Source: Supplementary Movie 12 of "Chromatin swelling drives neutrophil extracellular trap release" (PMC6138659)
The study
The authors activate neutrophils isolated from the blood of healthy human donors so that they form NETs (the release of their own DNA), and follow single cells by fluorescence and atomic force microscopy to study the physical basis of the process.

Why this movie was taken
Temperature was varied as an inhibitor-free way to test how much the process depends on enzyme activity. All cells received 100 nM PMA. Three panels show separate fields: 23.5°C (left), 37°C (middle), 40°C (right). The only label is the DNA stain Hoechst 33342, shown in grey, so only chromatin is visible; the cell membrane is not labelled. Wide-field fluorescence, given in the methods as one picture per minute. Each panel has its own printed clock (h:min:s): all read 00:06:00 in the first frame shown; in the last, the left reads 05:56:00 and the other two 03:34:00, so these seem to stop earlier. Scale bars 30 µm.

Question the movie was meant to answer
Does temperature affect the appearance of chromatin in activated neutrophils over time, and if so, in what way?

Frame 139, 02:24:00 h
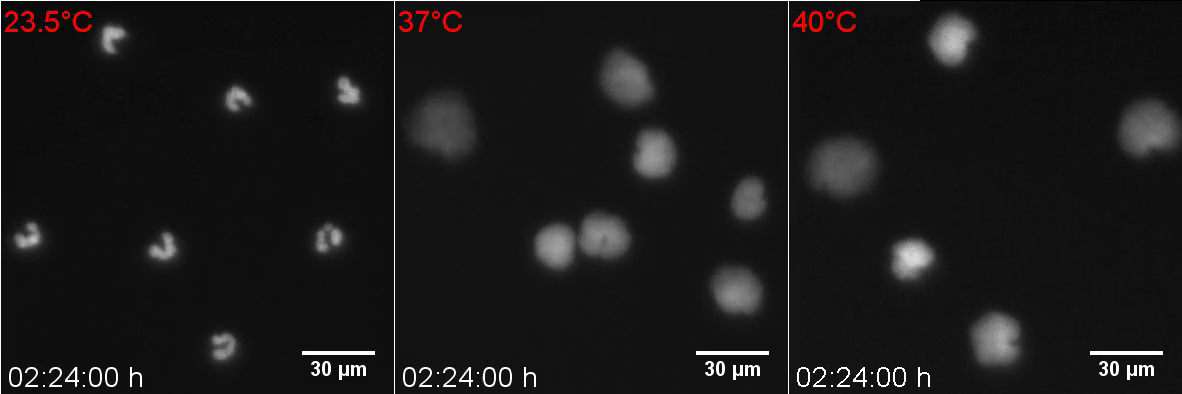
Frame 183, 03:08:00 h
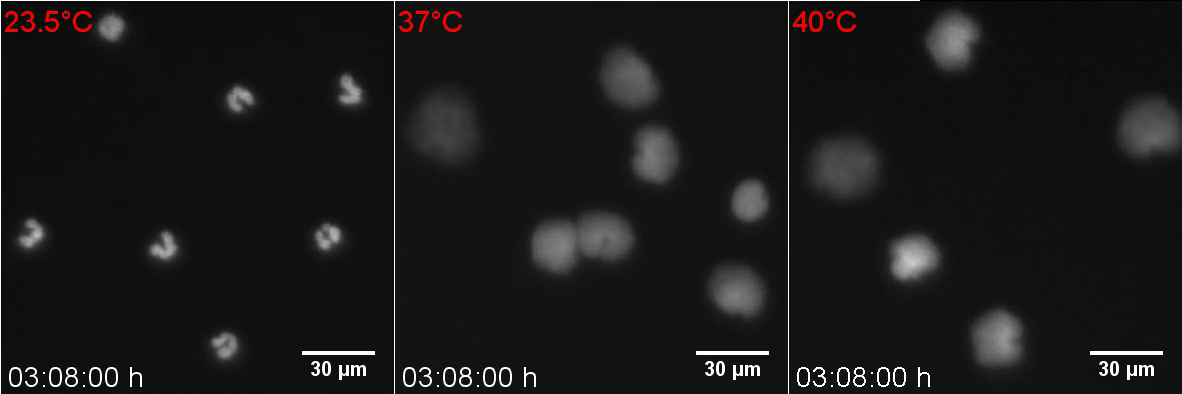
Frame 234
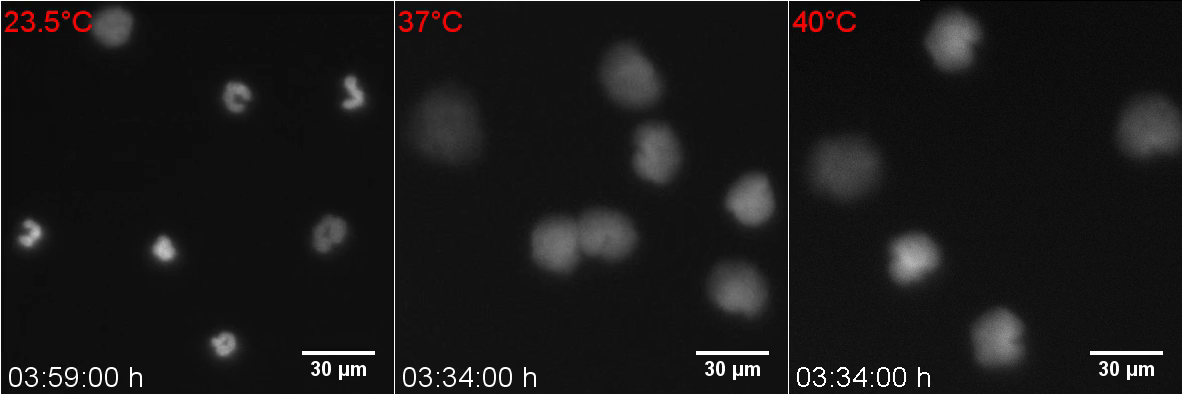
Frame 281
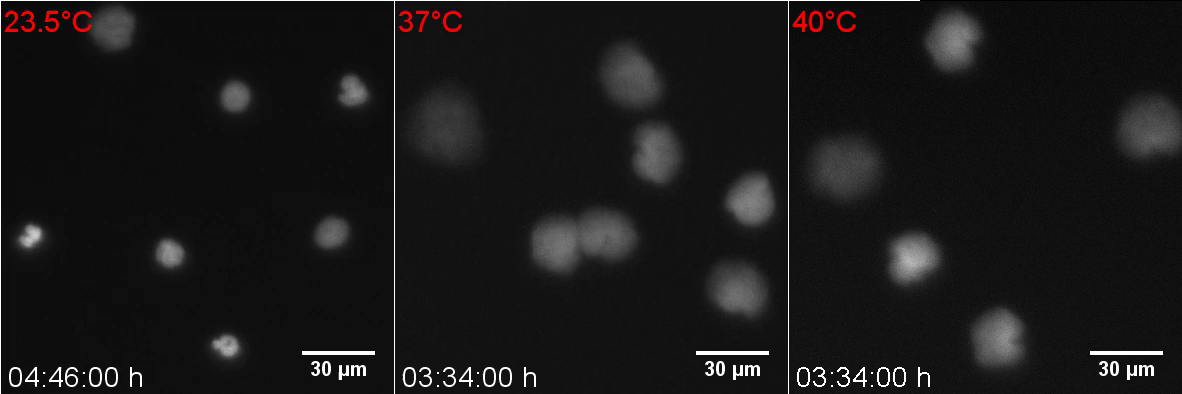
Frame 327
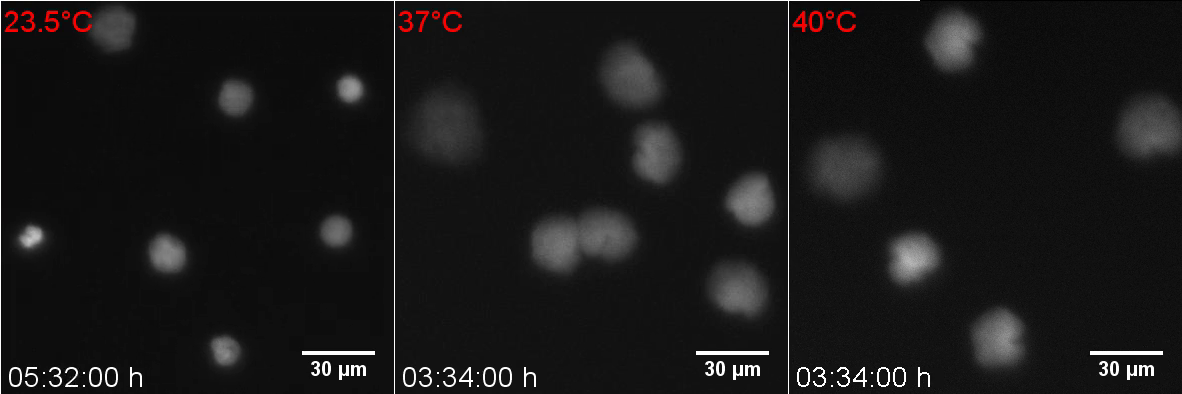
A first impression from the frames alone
In the cold, compaction into a bright clump lasts tens of minutes and is then reversed by loosening. Seen: an open V at frame 221 becomes a small, very bright clump by frame 231, stays so through frame 251 (clock about 04:16), then widens and dims, and later expands abruptly. It resembles the brief brightening of the 37°C clover nucleus but is longer. Inference: a pre-loosening rounding step may exist and be stretched by cold. A condensed, bright nucleus would normally suggest apoptosis or pyknosis, so its later decondensation is notable and could mean that the two states are confused in snapshots.

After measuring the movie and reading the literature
One chilled neutrophil nucleus compacts before loosening
One chilled neutrophil drew its open V-shaped nucleus into a small bright ball for about half an hour before its DNA loosened; smaller shrinkages precede loosening in a minority of other cells, warm ones included, so the event is real but not shown to be caused by cold or to be reversed cell death.

What could not be tested comes first: there is no membrane label, z-stack, death marker or unstimulated control for this cell, and too few cold cells to compare durations. The cause is therefore open.

The event itself is real, in one cell. In the 23.5°C field the central V-shaped nucleus contracts from 73.5 to about 47 µm² (-35%), staying below 93% of baseline for 35 frames, while peak brightness rises 46% and the summed Hoechst signal changes by 2%. Between frames 254 and 255 it jumps to 61.6 µm², loosens, and expands again at about frame 320. A non-expanding neighbour is flat over the same frames and nothing saturates, so focus, lamp and scaling are excluded. The first reader's 'stays so' is imprecise: it keeps shrinking until it gives way.

Smaller dips of 10% or more just before loosening occur in 7 of 18 nuclei of Movie 12 (4/6 cold, 2/7 at 37°C, 1/5 at 40°C) and in 13 of 45 in Movie 3 against 0 of 45 in a placebo window. Most nuclei do not dip that far. In Movie 7 it is 1/1 with LPS but 0/3 with PMA and 0/4 with ionophore, and Movie 17 is too noisy to count. In four of the six lesser Movie 12 dips the outline does not become rounder, so these need not be the same event.

Cold stretching is not supported. Cold dips last 6, 9, 15 and 35 frames; 37°C ones 14 and 29. In one of six confocal cells, presumably at 37°C, lobes merge within about eight minutes as the cell contracts, and the nucleus stays compact for about 36 minutes before expanding. This is the best evidence that the clump is gathered lobes, but it is one other cell. That cell rounding pulls lobes together, or that release is lamin rupture, is inference; the paper places lamin tearing near this time. Stacking along the optical axis remains possible.

Reversed apoptosis is unlikely, as the nucleus does not fragment and expands in two steps like its neighbours, but no marker was used.

The paper says P1 area 'stayed constant', yet Fig. 1b falls from about 60 to 48 µm² and Supplementary Fig. 3a cell 3 dips; other plotted traces do not. Trapalyzer already defines a bright rounded-nucleus stage of NETosis. Thiam 2020 could not be opened, and the panels of Supplementary Figs 5 and 8 were not viewed. What is left as new is one well-timed cold example and the dip counts: a new case of a known kind, of modest interest.

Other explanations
1. Tilt or stacking of lobes along z without merging: about 25%. FOR: sum constant, wide-field only, no z data. AGAINST: progressive over 35 frames, V not restored after loosening, merging seen directly in one confocal cell.
2. Apoptosis or pyknosis, then reversal: about 5%. FOR: small, bright, round. AGAINST: no fragments; later two-step expansion as in neighbours. No annexin or caspase label, so not excluded.
3. Focus, lamp, scaling, saturation: below 2%. Flat neighbour, constant sum, no saturation; defocus would enlarge and dim.
4. Dye uptake or permeabilisation: below 3% for this cell (sum -2%). It does contribute elsewhere: sums rise 8-22% in the 37°C and 40°C dips, and M4 brightens 25% with no area dip (sum +23%), so peak brightness alone is not evidence of compaction there.

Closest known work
Nearest opened: PMC10285529 Trapalyzer: loss of lobulation to a partly or fully rounded nucleus before envelope rupture, with a 'rounded nucleus' class of particularly high total-DNA brightness. Differs: regards it as already decondensed, no single-cell time course of area, no cold. Left as new: one timed cold example of contraction with conserved Hoechst sum and abrupt release, and the dip counts.
PMC6138659 (source, opened): plots a dip at t1 in some cells and reports lobe merging; does not name or time it.
PMC10418979 (opened): nuclear segments fused at 60 min, with swelling; fixed cells.
PMC10486724 (opened): 'fusion of nuclear segments' as a stage.
PMC8899566 (opened): early ROCK/actomyosin activity; nuclear contraction not seen in passages read.
PMC6079026 ApoNETosis (opened): apoptosis together with NETosis after UV; different trigger.
PMC7132277 (Thiam 2020): could not be opened, so it may already contain this step. PMC10577177 (temperature and NETs): search listing only.

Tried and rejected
First crop missed the nucleus; first script failed on an import. Automatic onset detection mis-set R4 and some cold cells, so Movie 12 was redone with hand-set onsets; these were chosen with the curves in view, which may favour dips. Minimum-search bias was checked with a placebo window in Movies 3, 7, 12 and 17, not in the hand-set pass or confocal. Confocal blue intensity rejected as a density measure because of bleaching. Movie 17 left panel is the Movie 12 37°C field and was not counted. Withdrawn from my first version: that the event repeats in 4 of 4 movies, that lesser dips are the same gathering step, and that the step is general.

